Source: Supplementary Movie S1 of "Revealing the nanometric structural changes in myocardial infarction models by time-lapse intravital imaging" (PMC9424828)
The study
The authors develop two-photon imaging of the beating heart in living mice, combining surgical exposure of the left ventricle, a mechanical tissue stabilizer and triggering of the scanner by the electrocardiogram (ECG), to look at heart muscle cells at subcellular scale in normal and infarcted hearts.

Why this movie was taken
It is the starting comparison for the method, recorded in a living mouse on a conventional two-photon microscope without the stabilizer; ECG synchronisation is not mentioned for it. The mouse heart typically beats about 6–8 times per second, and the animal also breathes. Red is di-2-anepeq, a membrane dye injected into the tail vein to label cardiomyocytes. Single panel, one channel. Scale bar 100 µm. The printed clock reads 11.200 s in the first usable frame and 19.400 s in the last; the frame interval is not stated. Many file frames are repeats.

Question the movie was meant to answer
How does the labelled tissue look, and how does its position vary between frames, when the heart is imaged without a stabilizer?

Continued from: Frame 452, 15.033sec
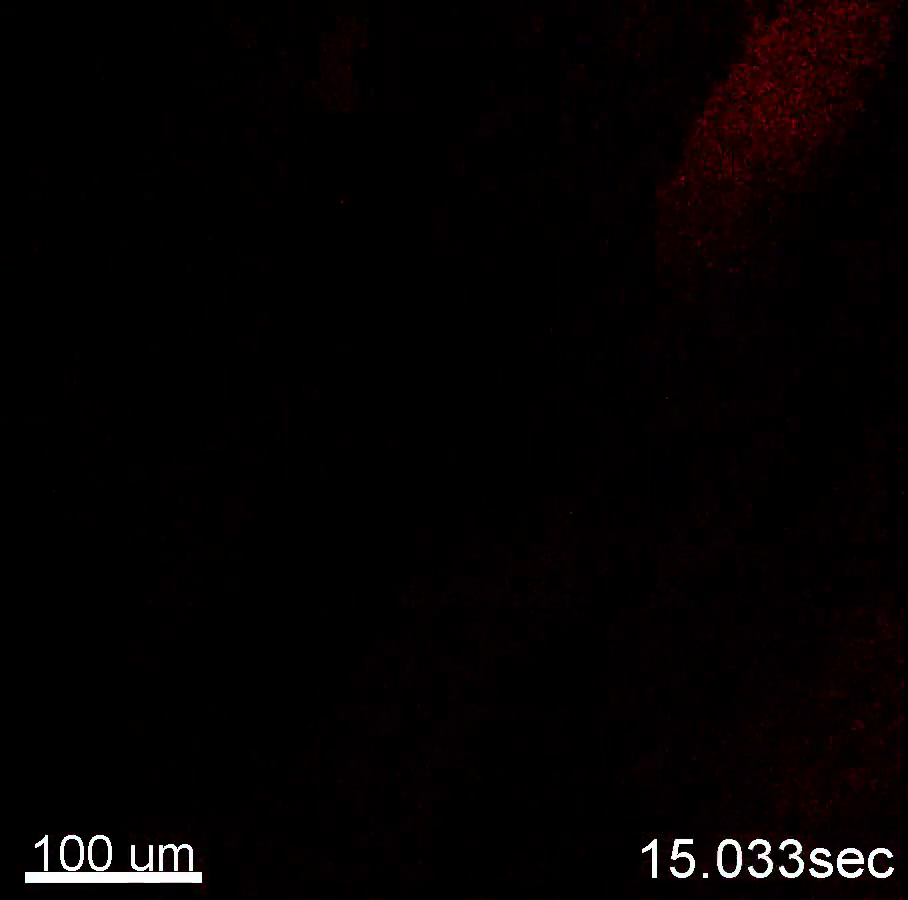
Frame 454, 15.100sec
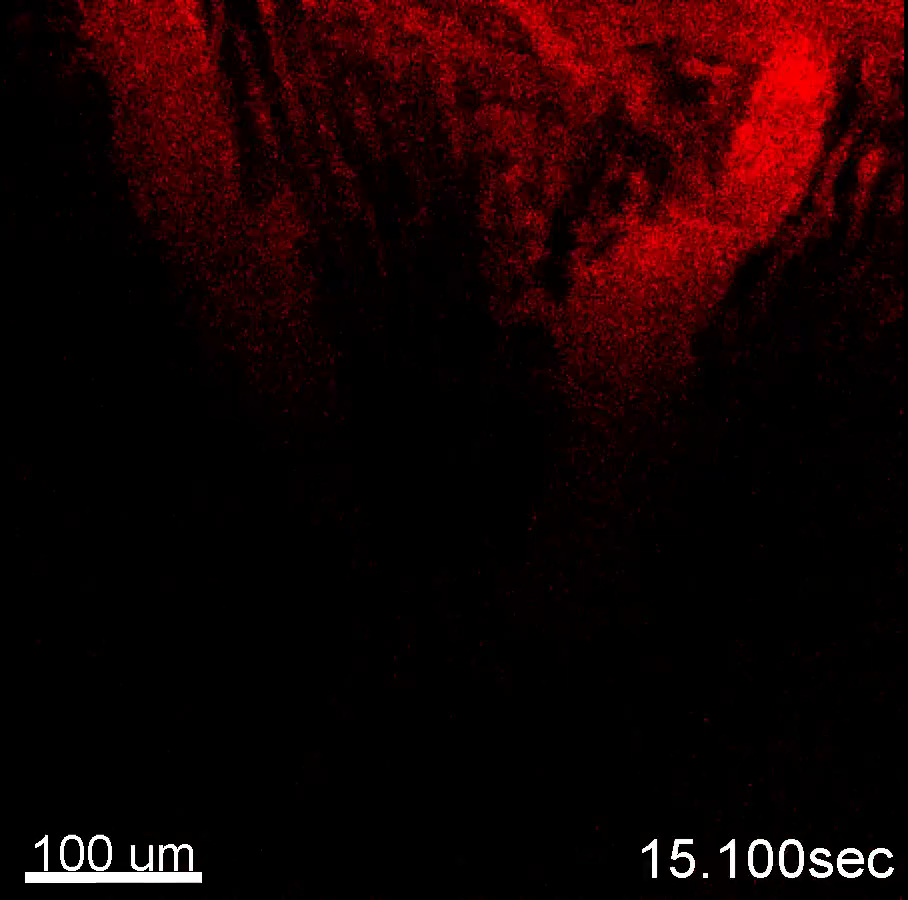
The loose ventricular wall reaches the deep end of its swing and snaps back. From 15.033 to 15.066 s only the large vessel limb remains, dim and sliding slightly; the faint tissue at the opposite margin, which had seemed to persist, now disappears too. By 15.100 s that vessel shines again, with a second vessel and the muscle between them, much faster than the fade before it. The vessel is little displaced, so depth again dominates.

Near-darkness at about 14.73 s and now at 15.03–15.07 s lies about 0.32 s apart, with one smooth rise and fall of the fork between. That is about twice the spacing seen at 11–13 s, so the heartbeat has probably slowed, though no ECG shows it.

Lines about 20 µm apart run beside both vessels, fitting the borders of myocyte rows and the capillaries along them. Both vessels and the muscle fade toward the same end, probably from tilt, though the wall moving in depth during a line-by-line scan could produce the same gradient.

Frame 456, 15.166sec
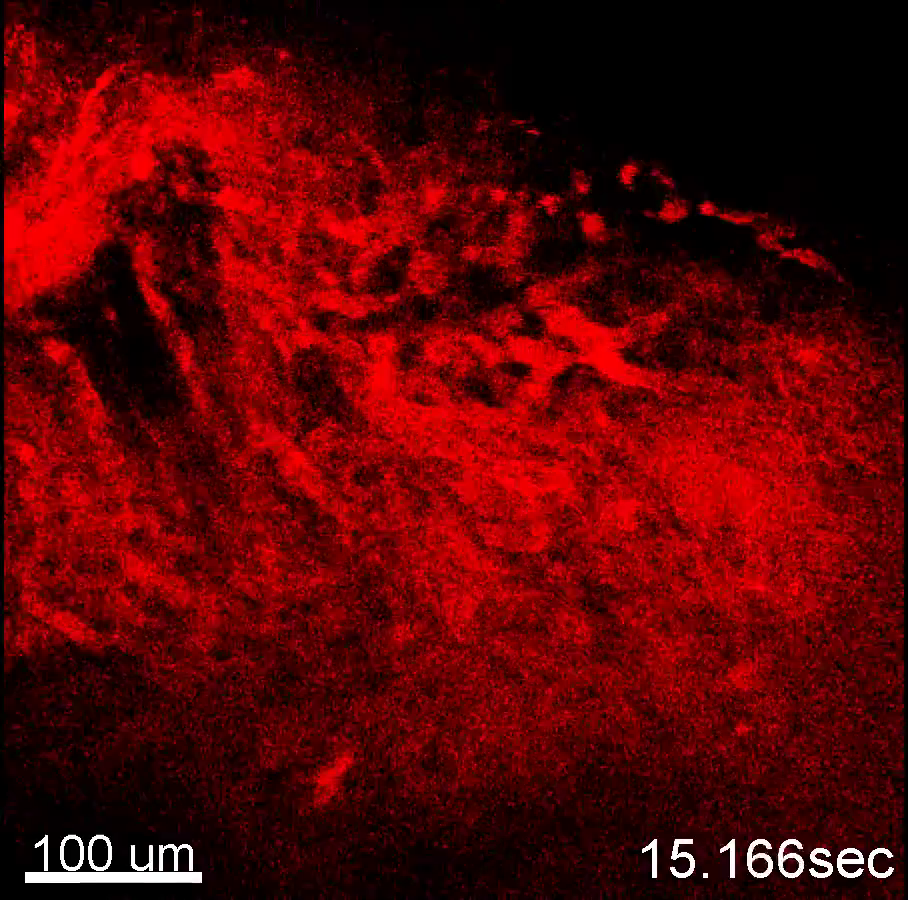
The beating wall swings through a deep range of its own layers in 66 ms as another large excursion begins, about 0.7 s after the last. The fork is replaced by 15.133 s with bright muscle, where lines about 15 µm apart again suit the borders and capillaries of myocyte rows. By 15.166 s an irregular mesh takes over, bounded by a thin, broken, labelled rim with darkness beyond. The rim is probably the epicardial surface cut obliquely, as in the excursions around 13.5 and 14.55 s. The mesh could then be subepicardial tissue, though obliquely cut muscle distorted by motion during scanning remains possible.

If so, the wall is tilted, with its surface on the rim side and deeper tissue opposite. The rim side ends sharply, while the opposite side dims gradually, as expected when overlying tissue weakens signal with depth. The run from near-darkness at 15.066 s through vessels and muscle to the rim takes only 100 ms and again puts the dark views at the deep end. Whether this is contraction, filling or a breath carrying the beat along remains unknown.

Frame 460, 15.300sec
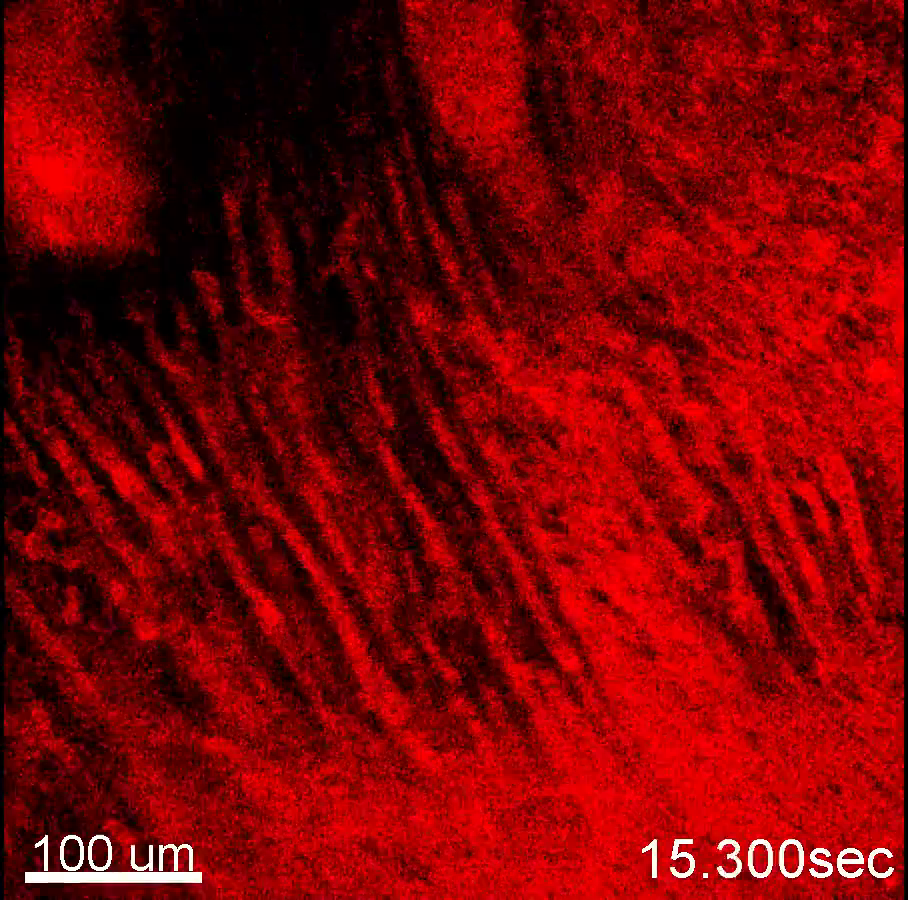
The ventricular wall sweeps its own surface across the focal plane, nearly stops there, and swings back. By 15.200 s its labelled margin has retreated about 100 µm, leaving much of the field empty. Through 15.266 s irregular fragments along that margin shift only some 20–50 µm per 33 ms while the muscle edge recedes a little further. Within the next 33 ms muscle and vessels refill the field. The near-pause is probably the shallow turning point of the large excursion, where a breath and the beat may add up. The muscle's return about 167 ms after its 15.133 s view is the way back of the same swing rather than a separate beat.

The fragments are probably small surface vessels or subepicardial tissue, with space outside the heart beyond them.

By 15.300 s, strands about 15–25 µm apart run obliquely below a roughly 70 µm-wide vessel, fitting the borders of weakly labelled myocytes and the capillaries between them. The sharply edged, strongly labelled patch beside the strands also appeared at 12.833 and 14.63 s, so it is probably another vessel.

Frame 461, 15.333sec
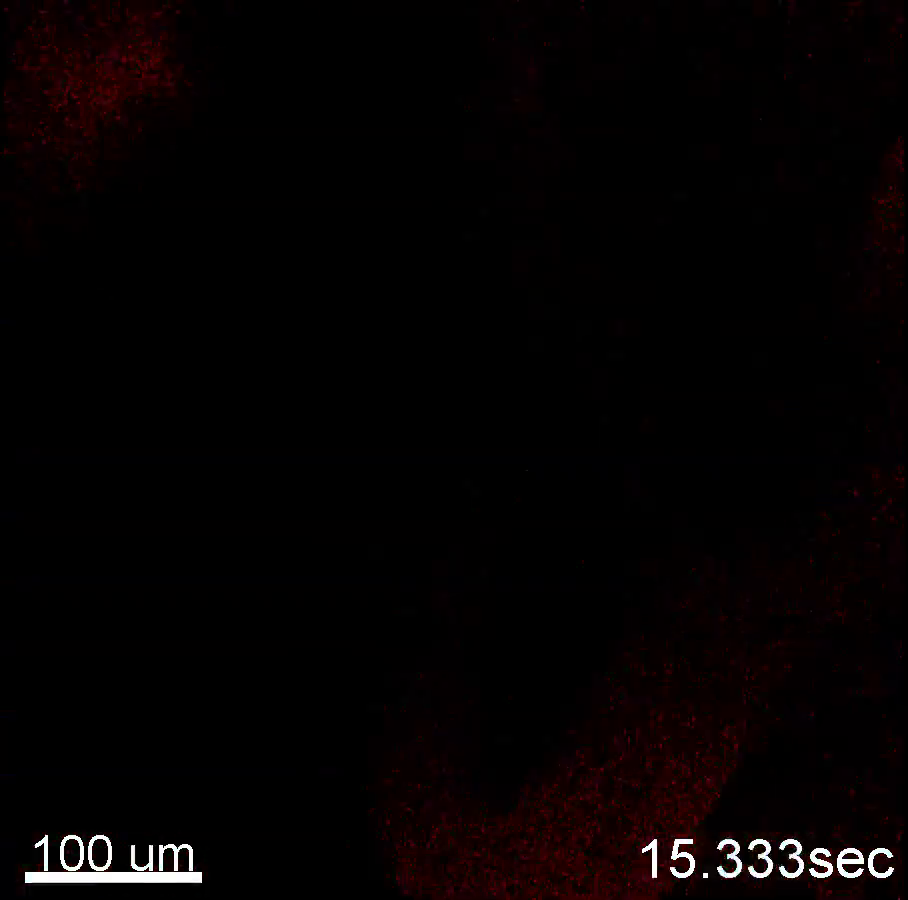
The loose ventricular wall carries focus past the muscle and deep into the wall within 33 ms, much faster than breathing would be expected to move it. The rows of muscle vanish almost entirely. What remains, very weakly, is a smooth-edged V with a wide limb roughly 75–80 µm across. Its place and shape match the second V seen at 14.63 s, where the thinner vessel meets the trunk below the fork, so the deepest part of the vascular tree is probably the last to be lost. Its unswollen width and the speed of the loss suit displacement rather than dilation or dye loss.

The strong patch beside the muscle also dims, but its edge stays within about 20–30 µm, so this step is mainly in depth.

Vessel-only views at 15.066 and 15.333 s lie 267 ms apart, with the apparent surface rim between them. The wall therefore crosses its muscle twice in one swing, outward to the surface and back. A slowed beat carried by a breath could explain this.

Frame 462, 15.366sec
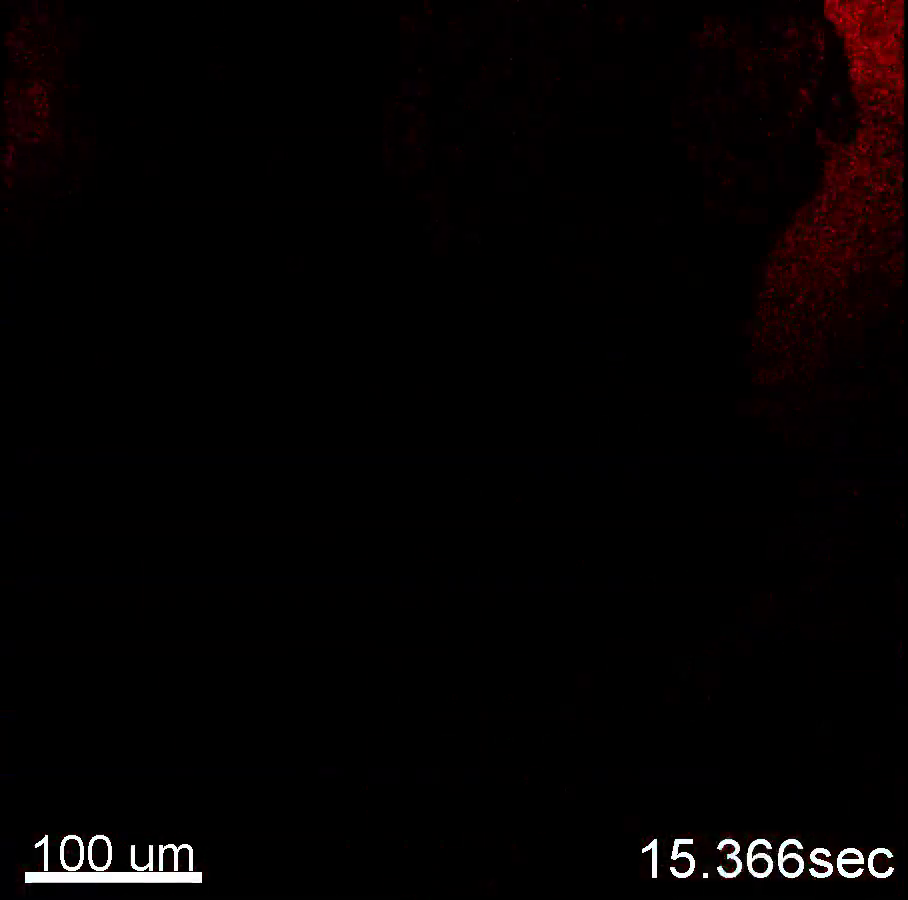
The ventricular wall slides sideways while tilting through focus, so one vessel region enters as another leaves. A smooth-edged, evenly labelled band at the field margin was barely visible at 15.333 s; it now extends roughly 50–60 µm farther in, while the patch on the opposite side retreats about as far in the same direction and dims. That matched shift in 33 ms is close to 2 mm/s, like the 12.87–12.90 s jump, and again favours a heartbeat-driven movement over breathing.

Sliding alone cannot explain the nearly complete loss of the deep V where trunk and thinner vessel meet. It probably changed depth, while the band brightens at one end and fades along its length, as expected of an obliquely cut vessel. Whether this is contraction or filling remains unknown, and no muscle rows are resolved.

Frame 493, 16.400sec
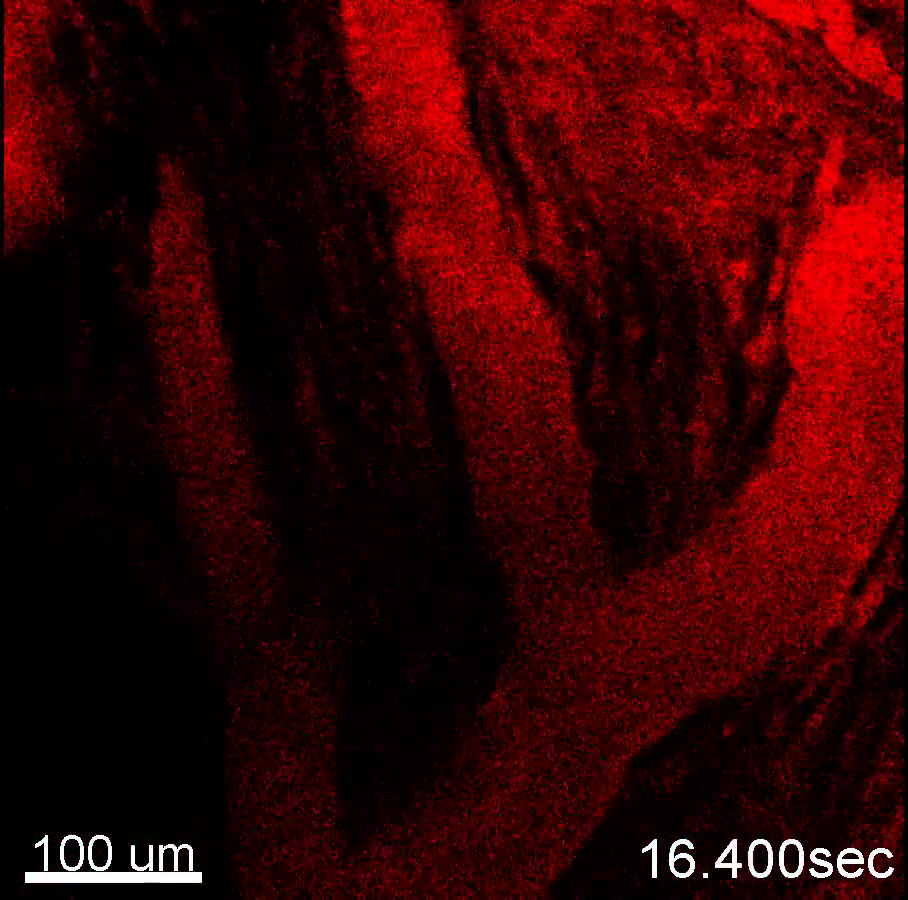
The unrestrained ventricular wall repeats a sequence of views, suggesting a cyclic path rather than random wandering. The fork fills the field from 15.43 to 15.57 s, sinks to one dim limb by 15.63–15.70 s, partly returns by 15.77 s and weakens again by 15.90 s. These losses lie about 0.23–0.32 s apart, roughly twice the beat spacing at 11–13 s, with smooth change between, so the heart has probably slowed. A large excursion then brings fork, muscle and, by 16.03–16.10 s, the probable epicardial rim and mesh. The wall returns through muscle to near-darkness at 16.233 s, and by 16.400 s the fork is back about 35 µm from its 15.533 s position. The last excursions began 1.07, 0.70 and 0.83 s apart, as breaths interacting with beats might.

The vascular tree is now clearest: a thinner vessel widens toward the trunk below the fork and joins it, as a venous tributary or an arterial branch would; flow is unseen. The band at 15.366 s was probably one limb of this fork. Between limbs, labelled lines about 15–20 µm apart again suit the borders and capillaries of weakly labelled myocytes; T-tubules remain unresolved.

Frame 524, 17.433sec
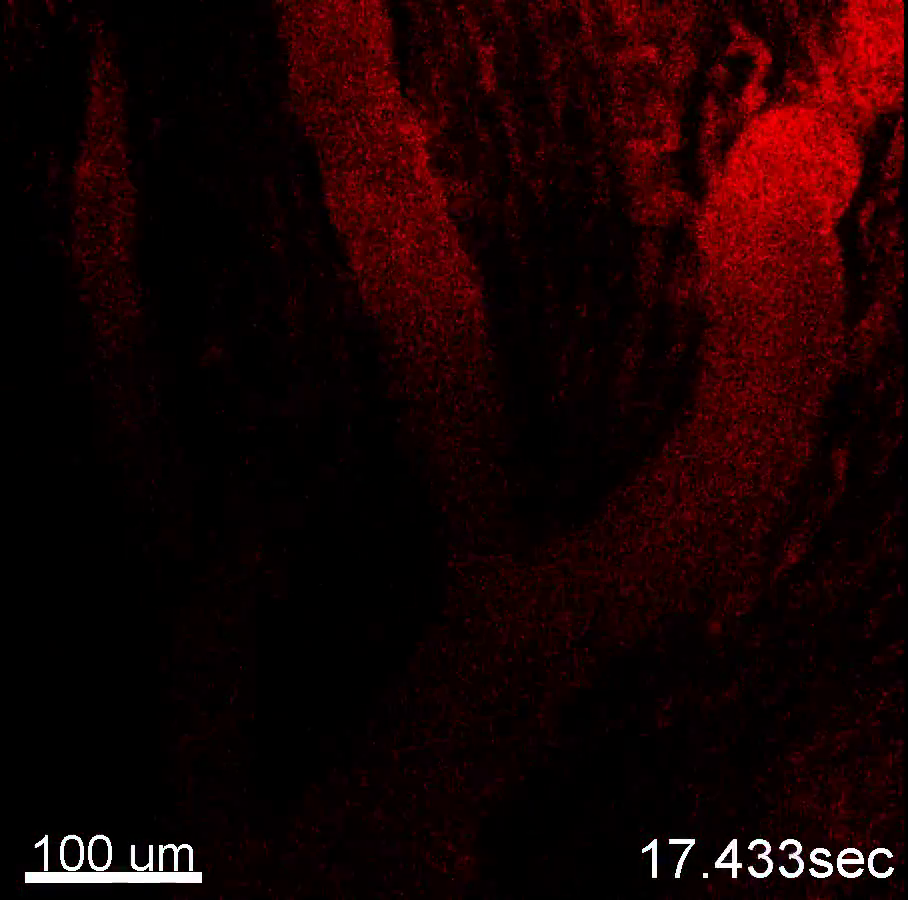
The ventricular wall pauses, as expected of a much slowed heart. The fork holds within about 10 µm from 16.400 to 16.566 s and stays visible throughout, then fades smoothly to near-darkness by 16.77–16.80 s. It had been in view for about 0.4 s, longer than two beats at the earlier rate. A long diastole is the likely reason, though no ECG shows the phase.

A large excursion follows, about 0.9 s after the previous one. Fork and muscle return by 16.866 s, the probable epicardial rim and mesh cross the field from 16.90 to 17.00 s, and the fork is back at 17.033 s. Only dim vessels remain from 17.066 s, and near-darkness follows at 17.20 s. The fork then refills by about 17.37 s and at 17.433 s lies about 25 µm from its dim 17.266 s view, clearly weaker than at 16.400 s, so depth has probably shifted.

The trunk below the fork fades while its limbs stay labelled, consistent with tilt. One limb's rounded shoulder and narrow neck, absent at 17.266 s, resemble the blunt end seen at 13.93 s; an oblique cut or a bend explains them better than vessel constriction. Small rounded bodies near the rim could be subepicardial cells or vessels cut across.

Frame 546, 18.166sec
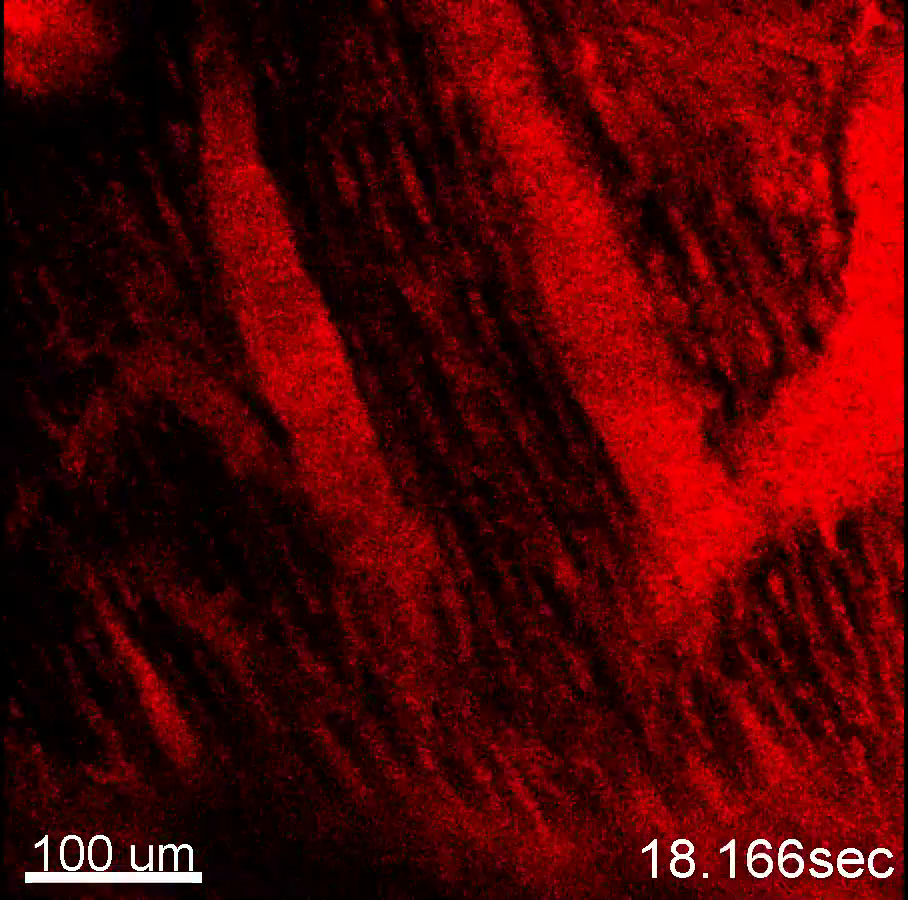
The ventricular wall now swings slowly while its baseline depth drifts. The fork is nearly lost by 17.57–17.60 s, returns only weakly at 17.67–17.70 s, lingers dimly to about 17.87 s and is almost gone at 17.93–17.97 s. Near-darkness at 17.20, 17.58 and 17.96 s thus recurs about every 0.38 s, less than half the earlier beat rate. The changes between are smooth, so a strongly slowed heart is likely. The weaker return suggests focus settling deeper in the wall.

A large excursion follows, about 1.2 s after the last. The fork returns by 18.033 s, muscle rows, mesh and the probable epicardial rim fill the field from 18.066 to 18.133 s, and at 18.166 s the fork is back some 140–170 µm from its 18.033 s place, within a wide view of muscle. Labelled lines about 20 µm apart run beside the thinner vessel and the near limb of the fork, fitting the borders and capillaries of dark myocyte rows along one fibre direction. Muscle rows occupy the place below the fork where the trunk was, so the trunk probably lies deeper.

The limb's shoulder and notch recur around 18.033 s, so they probably reflect a real bend or branch rather than scan distortion.

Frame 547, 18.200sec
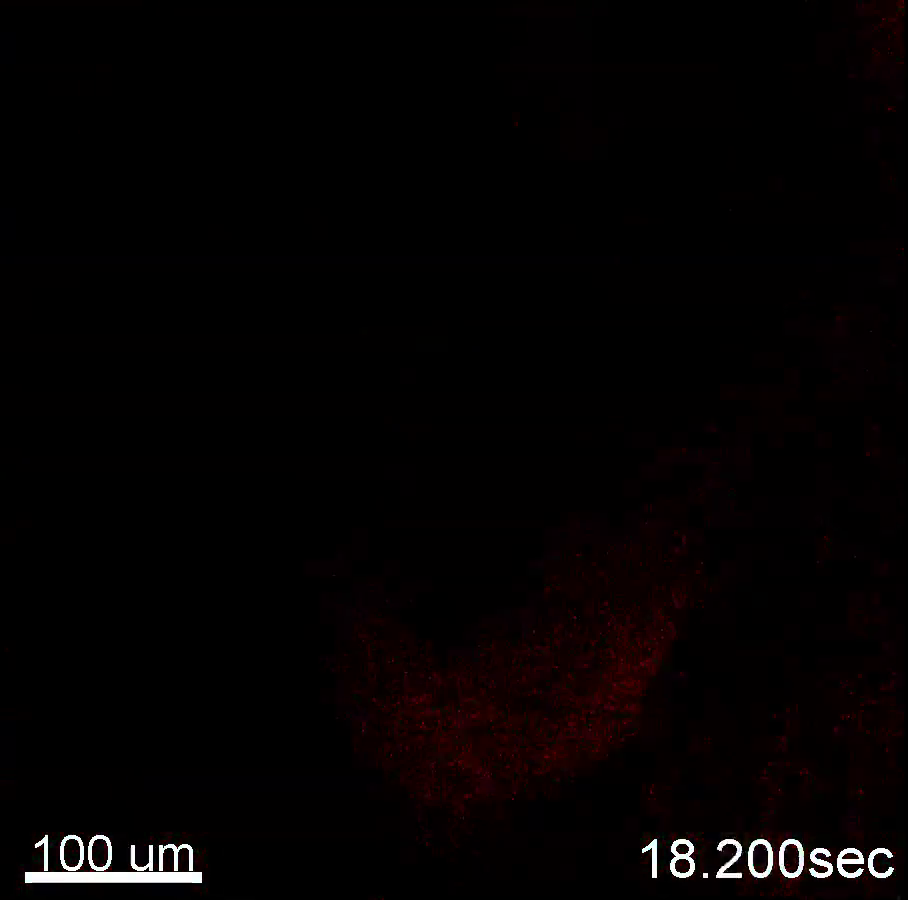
The unrestrained ventricular wall drops almost entirely out of focus within 33 ms, just after its outer muscle filled the field. A very dim V is all that remains. It sits where the trunk below the fork should meet the thinner vessel and resembles that second V as seen at 14.63 s, so it is more likely this deeper junction than the fork carried across the field. The wall's sideways speed therefore cannot be read from it. A fast loss of this kind suits a rapid phase of the heartbeat, such as contraction or early filling, better than breathing alone.

The muscle rows between the limbs and the fork itself should still lie within the field after a modest slide. Their disappearance needs a change in depth. Surface, muscle and fork came into view in the preceding views and now give way to the deepest vessels, so focus has probably gone deeper into the wall. The V's limbs fade away from their junction, as expected if the vessels arch through focus or the wall is tilted. Such sudden dimming again argues against dye loss.

